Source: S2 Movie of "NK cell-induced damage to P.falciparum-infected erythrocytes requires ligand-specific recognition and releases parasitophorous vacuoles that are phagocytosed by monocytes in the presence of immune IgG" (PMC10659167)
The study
The authors mix primary human NK cells with human red blood cells infected with the malaria parasite P. falciparum, in the presence of antibody that coats red cells, and study how the cells interact and what becomes of the red cell and the parasite inside it.

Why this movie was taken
It is one of several live recordings made to follow single cells over time, which flow cytometry cannot do. NK cells are stained with eFluor 450 (blue) and infected red cells with eFluor 670, a dye that binds primary amines (red). Rabbit anti-red-cell IgG (2 µg/ml) is present. Propidium iodide (PI), in the medium from the start, stains DNA only where membranes have lost integrity; its display colour is not stated. The fluorescence appears over a grey transmitted-light image. Single panel, confocal, 37°C, one frame per minute; 160 frames. No clock or scale bar is seen in the frames checked. Coloured strips at the frame edge look like cropping remnants.

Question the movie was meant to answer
How do an NK cell and an infected red cell behave together over time, and what changes, if any, occur in the red cell and its parasite, and when?

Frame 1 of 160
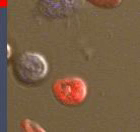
This system is antibody-dependent killing aimed at an unusual target: a red cell with no nucleus, housing a parasite inside its own vacuole. Anti-red-cell IgG should coat the red cell surface and offer its Fc ends to CD16 on the NK cell. In other targets, clustered CD16 triggers adhesion, actin remodelling and polarised release of perforin, granulysin and granzymes. Pores could let haemoglobin and other proteins escape, so loss of the amine dye would report red cell lysis. Which pore former matters is open: purified granulysin lyses late-stage infected cells, whereas these largely resist perforin [PMC8170093]. Because the red cell has no DNA of its own, PI staining inside it would point to the parasite, and would require both host and parasite membranes to be breached. The experiment asks whether these steps occur, and in what order.

For now the central red cell appears intact and unengaged. It retains strong eFluor 670 signal within a sharp outline, and the dye-poor patch with a refractile core is probably the parasite, perhaps with its haemozoin crystal. The nearest NK cell is rounded and separated from it by a narrow gap, with no visible synapse. Another eFluor 450-labelled cell, at the field's edge, is flatter and irregular, as a spread or crawling NK cell would be. No distinct PI signal is evident, though its unknown display colour limits that reading.

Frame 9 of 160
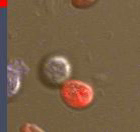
The NK cell has found the infected red cell and is holding on to it. It closed the gap within the first minute, and the two then stay together at one small contact for about seven minutes. That persistence suggests real adhesion, probably CD16 binding the IgG coat with help from integrins, though touch alone cannot show that CD16 is signalling. The NK cell stays rounded and has not spread over its target, so a mature synapse is not evident.

A second NK cell, more motile and trailing or extending ruffled membrane, comes close to the same red cell around frame 6. By frame 8 what is probably that cell lies well away, so proximity alone does not guarantee capture.

The red cell so far tolerates the contact. It keeps its eFluor 670 and sharp outline, and the granular, dye-poor parasite region persists without distinct PI signal. Either lytic granules have not yet been released or any damage is too small to let labelled protein escape.

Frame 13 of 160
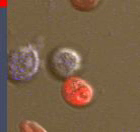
The NK cell keeps its hold on the infected red cell but has not yet begun to damage it visibly. Between frames 12 and 13 it swings around the red cell by about 17°, and the red cell turns with it by about the same amount, so the two move as one body. A contact that transmits rotation is more than loose touching. It is probably a small but firm patch of IgG-bound CD16 and integrins linked to actin, although flow could supply the force that turns the joined pair. The NK cell's underside narrows slightly toward the contact, but it remains round, so a broad, flattened synapse is still not evident.

The second NK cell crawls back over these four minutes, extending ruffled protrusions that reach the first NK cell's edge around frame 12. It has not reached the red cell.

The red cell retains its eFluor 670, so there is no sign of lysis. A second, smaller dye-poor spot is clear beside the granular parasite region, possibly another parasite or part of the same one. No distinct PI signal appears.

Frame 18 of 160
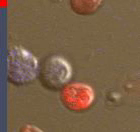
The NK cell stays with the infected red cell and turns it bodily, though it still makes no broad synapse. From frames 13 to 16 the NK cell creeps a few degrees further around, and the contact thins around frame 15, then looks close again; the narrowed underside noted at frame 13 does not persist. Between frames 17 and 18 the NK cell swings back by about 27°, and the red cell turns about 30° in the same direction while staying in place. Rotation shared this closely means the contact resists twisting, so the bond, probably IgG-bound CD16 with integrins, is firmer than its small width suggests. Medium flow could still supply the force.

The swing brings the NK cell close against the second NK cell, which keeps changing its ruffled edge but has not reached the target.

The red cell retains its eFluor 670 and sharp outline. Its parasite region looks different after the swing because the whole cell has turned, not because of injury. No distinct PI signal accompanies this, so after about 17 minutes of near-continuous contact there is still no visible lysis.

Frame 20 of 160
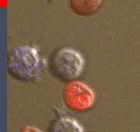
The first NK cell keeps its hold on the infected red cell while other cells gather around the pair. After staying at the red cell's side through frame 19, it swings back by about 30° within a minute, away from the second NK cell, and the red cell again turns by the same amount. The contact is narrow, but it couples the two cells rigidly rather than acting as a loose hinge. The second NK cell extends a short protrusion into the new gap.

A third cell, probably another NK cell given its ruffled edge and faint eFluor 450, enters between frames 19 and 20. Its thin, actin-driven-looking protrusions extend near the red cell without clear contact. Arrival within a minute is compatible with fast crawling, though drift could contribute.

Turning back with the swing, the red cell shows its parasite region and refractile core distinctly again, which confirms rotation rather than injury as the reason they looked different at frame 18. It retains eFluor 670 and shows no distinct PI signal, so lysis is still not evident.

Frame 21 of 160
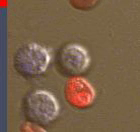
The first NK cell keeps its hold on the infected red cell, while the newcomer passes close by without being captured. The third cell, if it is the one that entered at frame 20, moves about one cell diameter in a minute, roughly where its thin protrusions had pointed. Those were therefore probably part of a leading edge rather than a reach for the target. It is now rounded with a smooth edge, as if it has paused and withdrawn them, and a narrow gap still separates it from the red cell.

The second NK cell also becomes rounder, and its remaining ruffles are concentrated on the side facing the first NK cell. This suggests repolarised actin, but not target engagement.

The tethered pair barely rearranges; the red cell's small shift is shared by its neighbours, so it is probably drift. Its eFluor 670, outline and parasite region persist without distinct PI signal, so there is still no visible lysis.

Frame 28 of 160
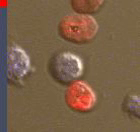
The first NK cell keeps its hold on its original infected red cell but does not retain a second one. Another infected red cell, with weaker eFluor 670 and a dark core that is probably haemozoin, first drifts in beside the target at frames 23 and 24, then lies against or very near the NK cell at frames 26 and 27. By frame 28 a clear gap separates them. If both red cells carry IgG, brief proximity is evidently not enough for lasting adhesion.

Red cells cannot crawl, so the large displacements of this cell between frames point to medium flow, which makes the persistent pairing more convincing as true attachment. Two tiny dye-bearing bodies, about a fifth of a red cell across, also float past at frames 22 to 25; they could be red cell fragments or free merozoites, but did not come from the target, whose outline is intact. The third cell is gone by frame 22, an irregular, refractile cell or cell fragment passes beside the target at frame 26 only, and the second NK cell, still ruffling, moves away.

The target keeps its dye, outline and internal pattern, and has stopped turning with the NK cell's small swings, so it is probably now held by the substrate. With no distinct PI signal, lysis is still not evident after about 27 minutes.

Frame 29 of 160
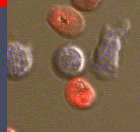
The first NK cell keeps its hold on the infected red cell while another motile cell arrives beside the pair. This newcomer is probably an NK cell, given its eFluor 450 and ruffled membrane. It is strongly elongated, with a thin, flattened skirt at one end and forked projections at the other, a front-rear polarity typical of crawling lymphocytes. Which end leads is unclear from one frame. It may be the cell at the field's edge a minute earlier, but that link is uncertain. A gap still separates it from both partners, so it has not engaged the target.

The first NK cell, by contrast, stays round and only shifts slightly on its target, without a broadened synapse. The other infected red cell moves farther off and turns, again consistent with flow.

The target retains its eFluor 670, outline and granular parasite region and does not turn. With no distinct PI signal, there is still no visible lysis.

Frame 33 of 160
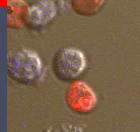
The first NK cell stays tethered to its infected red cell while the elongated NK cell crawls past both and reaches a different target. After first shifting toward its forked end and shortening at frame 30, the crawling cell turns. By frame 31 its broad, ruffled end leads and the thin, knobbed end trails, resolving the uncertainty at frame 29: the flattened skirt is probably an actin-rich lamellipodium and the knob a myosin-contracted uropod. It sweeps around the tethered pair without stopping and by frame 33 lies shorter and rounder against what is probably the other infected red cell, its tail still visible. One frame of contact cannot establish capture.

The neighbouring NK cell moves closer and ruffles toward the pair, but a gap remains. The tethered NK cell stays round, with no broad synapse.

The target's parasite region stays granular, and a rounded, dye-rich area beside it is clearer, perhaps through slight tilting. Retained eFluor 670 and no distinct PI signal mean no visible lysis after about 32 minutes.

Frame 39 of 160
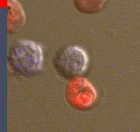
The tethered NK cell still has not visibly lysed its target, but a damaged-looking cell drifts past that may preview what killing looks like here. At frame 37 a pale, round body with little eFluor 670 and a central refractile structure appears beside the pair. A minute later a body with a granular yellow-orange centre in a faint halo lies near another red cell, and it is gone by frame 39. If these are the same object, it could be a lysed infected red cell whose exposed parasite DNA binds PI. Parasites in other recordings from this study take on the same signal when they are outside or in emptied red cells, which supports reading it as PI, though a dying nucleated cell remains possible.

The crawling NK cell leaves the other infected red cell by frame 34, so that contact was not capture. The neighbouring NK cell ruffles toward the pair, then rounds up.

The tethered NK cell stays round at the same distance from its target, so its contact has not matured. The target keeps its dye. Its dark parasite region looks narrower, which slight tilting could explain, and no PI-like signal appears inside.

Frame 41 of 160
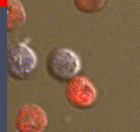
The first NK cell is still tethered to its infected red cell, and the contact has not matured into a broad synapse. Over two minutes it swings about 16° around its target while the red cell neither moves nor turns. This differs from the swings before frame 20, when the pair turned together. The red cell is probably now anchored to the substrate, so the NK cell pivots or rolls at the contact instead. The NK cell keeps its round outline throughout.

The pattern inside the red cell does change slightly, its dark parasite region, probably with haemozoin, looking closer to the edge away from the NK cell at frame 41 and the rounded dye-rich area less distinct. Slight out-of-plane tilt or movement of the contents could explain this. Retained eFluor 670, a sharp outline and no distinct PI signal mean no visible lysis after about 40 minutes.

The neighbouring NK cell briefly points toward the pair, then draws back with a small protrusion facing elsewhere. Another dye-labelled red cell arrives within a minute, probably by flow, and touches neither partner.

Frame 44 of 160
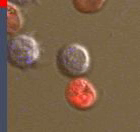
The first NK cell keeps its hold on the infected red cell, but its attachment point seems able to move. The NK cell swings back by about 16°, mostly between frames 41 and 42, while the red cell stays in place and its dark parasite region keeps nearly the same position. The red cell again does not turn. Bonds probably break and re-form along the IgG-coated surface, or a short, flexible tether lets the NK cell roll; a fixed patch turning both cells together fits less well than it did before frame 20. The NK cell remains round above a narrow contact, so there is still no broad synapse.

The neighbouring NK cell ruffles at frame 42, rounds up, and by frame 44 lies close to another dye-labelled red cell at the field's edge, without clear capture. The newly arrived red cell is gone within a minute, as flow would explain.

The target retains its eFluor 670, outline and rounded dye-rich area, with no distinct PI signal, so there is still no visible lysis after about 43 minutes.

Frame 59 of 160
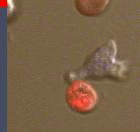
The first NK cell has probably switched from resting on its target to crawling, with its rear still held at the red cell. It stays round above the narrow contact through frame 56. At frame 57 its underside broadens and flattens against the red cell, the best hint yet of a spreading synapse, but it is brief: by frame 58, one minute later, an elongated cell lies there instead, pointing away, with a thin tail on the red cell's top. At frame 59 its front carries broad, forked ruffles and the tail ends in a knob. This looks like an actin-driven front and a contracted uropod, with IgG-bound CD16 or integrins perhaps anchoring the rear. It carries about as much eFluor 450 as the round cell did, roughly half that of the brighter neighbouring NK cell, and no departing round cell is seen. Replacement by another dim NK cell within that minute is therefore unlikely, though not excluded.

The neighbouring NK cell extends a small protrusion toward the pair at frames 47 to 49 but leaves without engaging.

The target keeps its eFluor 670 and outline, does not turn as the NK cell elongates, and has become slightly rounder since frame 44. No distinct PI signal appears, so there is no visible lysis after about 58 minutes.

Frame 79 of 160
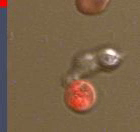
The NK cell keeps trying to crawl away while its tail holds it to the infected red cell, and the red cell slowly rounds up. The NK cell's body swings from the red cell's side at frame 62 to a long stretch in nearly the opposite direction at frame 66, then back by frame 69, while the tail stays at or very near the red cell's top. Such repeated redirection from one anchor supports an actin-driven front working against a rear adhesion, probably IgG-bound CD16 or integrins. The tail tip also shifts along the red cell's surface, so bonds probably break and re-form. At frame 79 the far end is compact and rounded, joined to the tail by a dim, flatter region, as if the NK cell is retracting its front.

The red cell barely moves or turns under this pulling, so it is probably stuck to the substrate. Its outline becomes nearly circular: width over length rises from about 0.82 at the start and 0.90 before frame 58 to about 0.96 now, without a larger outline. Its mean eFluor 670 has fallen by about a tenth since the start, while a neighbouring red cell's has not clearly dropped. Together these suggest osmotic swelling, perhaps through small pores, though tilting or parasite growth could contribute. The dark parasite region persists without distinct PI signal, so about 78 minutes in, lysis is still not evident.

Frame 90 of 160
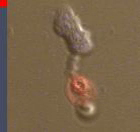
The red cell lyses between frames 81 and 82, within a single minute about 80 to 81 minutes into the movie, while the NK cell's tail is still attached. Most eFluor 670 disappears from the cytoplasm at once, leaving a pale ghost with a distorted outline around a dye-retaining parasite with a dark, probably haemozoin, core. The gradual rounding beforehand and the sudden loss fit osmotic rupture of a leaky cell. Pores from granule proteins probably began it; the haemozoin marks an older parasite, and purified granulysin lyses such late-stage infected cells, which largely resist perforin [PMC8170093]. Pulling by the NK cell or the parasite's own egress remains possible, though egress is less likely because no merozoites disperse. Lysis comes without a lasting broad synapse ever having been seen.

A round, dye-poor, refractile body appears opposite the NK contact in the same minute, most likely a membrane bleb or extruded contents, less likely a passing particle that stuck. The parasite looks more compact by frame 90, without distinct PI signal, so its own membrane may still be intact.

The NK cell keeps extending and redirecting its front without letting go, so lysis does not immediately trigger detachment.

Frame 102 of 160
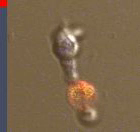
The parasite itself now loses its integrity, about a quarter of an hour after its red cell lysed. Up to frame 96 it remains a compact, dye-retaining body. At frame 97 that compact outline is lost and its material looks spread within the ghost. A granular yellow-orange signal first appears at frame 98, nears its full strength by frame 99 and persists. This is most likely PI binding parasite DNA, and it matches the body at frame 38, strengthening that reading. The delay, 16 minutes from lysis to PI, indicates two successive breaches and supports frame 90's suggestion that the parasite membrane initially survived.

The change of shape comes about a minute before PI, and the signal then fills much of the ghost before separating into two brighter clusters by frame 102. The parasite therefore probably ruptures rather than merely becoming leaky; tilting could contribute to the changed outline. Granzymes or granulysin reaching it through the opened red cell might cause this, as might exposure to extracellular medium; the movie cannot distinguish them.

The NK cell's tail stays at the ghost while its body swings aside from frame 98, then back above by frame 101, becoming rounded with thin protrusions by frame 102. Parasite damage therefore does not promptly release it either.

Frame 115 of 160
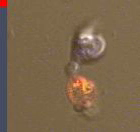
The NK cell still cannot free itself from the dead target, and the target's remains are breaking down further. The NK cell swings to the ghost's side by frame 104, stretches away at frames 109 to 111, folds back by frame 113, stretches again at 114 and is rounder by frame 115, always with its tail at the same end of the ghost. Its front therefore still protrudes and repolarises against a rear adhesion. At frame 115 the tail ends in a rounded knob, while the ghost is neither displaced nor clearly lengthened by the pull.

The round body opposite the contact abruptly loses its refractility between frames 110 and 111, leaving faint, collapsed-looking remnants attached to the ghost. This favours frame 90's membrane bleb over a stuck particle, since a sealed bleb would look like this if it burst and released its contents.

The probable PI signal persists but falls to roughly half its peak, through bleaching or loss of nucleic acid, and gathers toward the NK contact. No parasite recovery or dispersing merozoites are seen. At frame 114 another irregular cell with faint eFluor 450 and its own granular PI-like signal appears at the field's edge for one frame, perhaps an NK cell carrying a killed parasite or a dying cell.

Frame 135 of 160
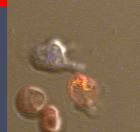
The NK cell keeps trying to leave in one direction after another, yet its tail stays at the dead target. From frames 116 to 128 its front repeatedly stretches, forks and bends to either side of the ghost, changing direction almost every minute. Between frames 128 and 132 it swings around to the ghost's side and curls, extends again by frame 134, then shortens by frame 135. The knob gives way to a slender tail whose tip lies along the top of the ghost. A narrow separation there could mean the bond is weakening, but release is not clear. Persistent IgG-bound CD16 or integrins probably hold the rear while the actin-driven front repolarises; flow may aid the swing.

The ghost barely moves or elongates during this pulling, so substrate adhesion probably resists it. Its probable PI signal persists, clustered toward the NK contact, with no sign of parasite recovery.

A cell passes at the field's edge at frames 133 and 134 without reaching the pair. Two dye-retaining red cells arrive by frame 135, probably by flow. They look intact, so IgG and medium alone need not cause lysis, though their earlier history is unknown.

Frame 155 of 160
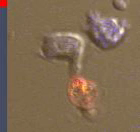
The NK cell remains caught on the dead target more than 70 minutes after the red cell lysed, still crawling hard against its own anchored tail. At frame 136 its front bends around to touch or nearly touch one of the two dye-retaining red cells, but it has withdrawn a minute later, so it can reach a new cell without capturing it. It folds beside the ghost at frame 138, stretches away by frame 148, stands straight above it at frame 152 and bends almost at a right angle by frame 155. That bend favours active repolarisation of an actin-driven front, since flow alone should align body and tail. The tail tip varies between a knob and a blunt end but is close against the ghost again at frames 152 and 155, so the narrow separation at frame 135 was not release. Undissolved bonds, probably IgG-bound CD16 or integrins, may keep this killer from moving on to new targets.

The ghost keeps its shape, bleb remnants and probable PI signal, so parasite damage looks irreversible. Another ruffled cell with stronger eFluor 450, probably an NK cell, appears nearby by frame 155 without touching the ghost. The two dye-retaining red cells leave, probably with flow.

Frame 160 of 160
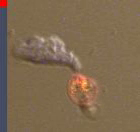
The NK cell ends the movie alive and motile but still unable to leave its dead target, nearly 80 minutes after the red cell lysed. It straightens away from the ghost at frame 156, shortens and broadens by 158, extends a forked front at 159, then swings to one side at 160. This minute-scale cycling suggests that actin protrusion and myosin contraction still work, while the rear bond, probably IgG-bound CD16 or integrins, fails to dissolve. The tail contracts to a knob with a slight gap at frame 158, but it is back close to the same spot a minute later, perhaps through a thin unseen tether.

The NK cell shows no PI-like signal, whereas the ghost keeps its own, so damage in this pair appears confined to the target. The other ruffled cell leaves within a minute without engaging.

The order is clear: lasting contact, slow rounding of the red cell, abrupt red cell lysis, then parasite failure about 15 minutes later. That this NK cell caused them remains an inference, because no lytic granules are labelled and its identity across frames 57 to 58 is not fully certain.

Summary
Anti-red-cell IgG probably links the infected red cell to CD16 on the NK cell, allowing a killer lymphocyte to engage a target that has no nucleus. The NK cell makes contact within the first minute and stays round on a narrow attachment. Until about frame 20 its swings turn the red cell with it; later the red cell no longer turns and the NK cell swings around it. Between 56 and 57 min an elongated, crawling NK cell takes that position, very probably the same cell, with its tail anchored to the target and its front repeatedly changing direction.

The red cell's outline rounds slowly, its width over length rising from about 0.82 to 0.96, as osmotic swelling would produce. At 80–81 min it abruptly loses most of its eFluor 670 and becomes a ghost around a dye-retaining, compact parasite. The parasite loses its compact outline by 96 min, and a probable PI signal appears in the ghost at 97 min and persists, indicating that the parasite has lost membrane integrity. A bleb-like body that formed with lysis collapses at 109–110 min. The NK cell remains motile and PI-negative to the end, 159 min, but never clearly detaches. Pore-forming granule proteins are the likely effectors, but none is visible here.

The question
The movie answers the sequence clearly for one pair but the cause only partly. Contact starts by frame 2 and lasts about 80 min before the red cell lyses, between frames 81 and 82. The parasite stays compact through frame 96, loses its outline at frame 97 and is probably PI-positive from frame 98, 16 min after lysis. The signal persists to frame 160, though it dims to roughly half or less of its peak, with no recovery or dispersing merozoites. The NK cell stays attached throughout; its eFluor 450 is similar before and after frames 57–58, which argues against replacement without excluding it.

Lysis during contact suggests NK killing, but granule release is not seen. PI's display colour is inferred, with support from parasites in other recordings of the study, and the movie has no control without NK cells or antibody.

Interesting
The NK cell cannot leave its dead target for nearly 80 min, despite vigorous crawling. The attachment is clear; the reason is not. In other targets, shedding of CD16 helps NK cells detach from antibody-coated cells, and blocking target caspases prolongs contact [PMC6122987]. Here CD16 may not be shed efficiently, or a red cell ghost may fail to provide the caspase signal. Blocking CD16 or integrins after lysis, altering ADAM17 activity and imaging CD16 at the tail would separate these.

The parasite outlasts its host cell by about 15 min, then spreads beyond its former compact area. The delay is fairly certain for this cell; its mechanism is a guess. In another recording from the study a red cell lyses and its parasite stays compact, without clear PI, for more than an hour, so an opened host cell need not doom the parasite that quickly. That favours granule proteins here, but it is one cell. Granulysin is a good candidate, since it lyses late-stage infected red cells, which largely resist perforin [PMC8170093]. Comparing granulysin, perforin and granzymes, alone and combined, with simple host-cell lysis would test this.

The red cell rounds for tens of minutes before it bursts, with no lasting broad synapse, while the NK cell is held by its tail. Early sublethal pores followed by slow osmotic swelling would explain both, though a late delivery from the uropod or mechanical pulling may combine with it. Confidence is low, since the contact's depth is unseen and tilting or parasite growth could add to the rounding. Labelled lytic granules, calcium imaging, osmotic protection and perforin-, granulysin- or myosin-inhibited cells would test this.

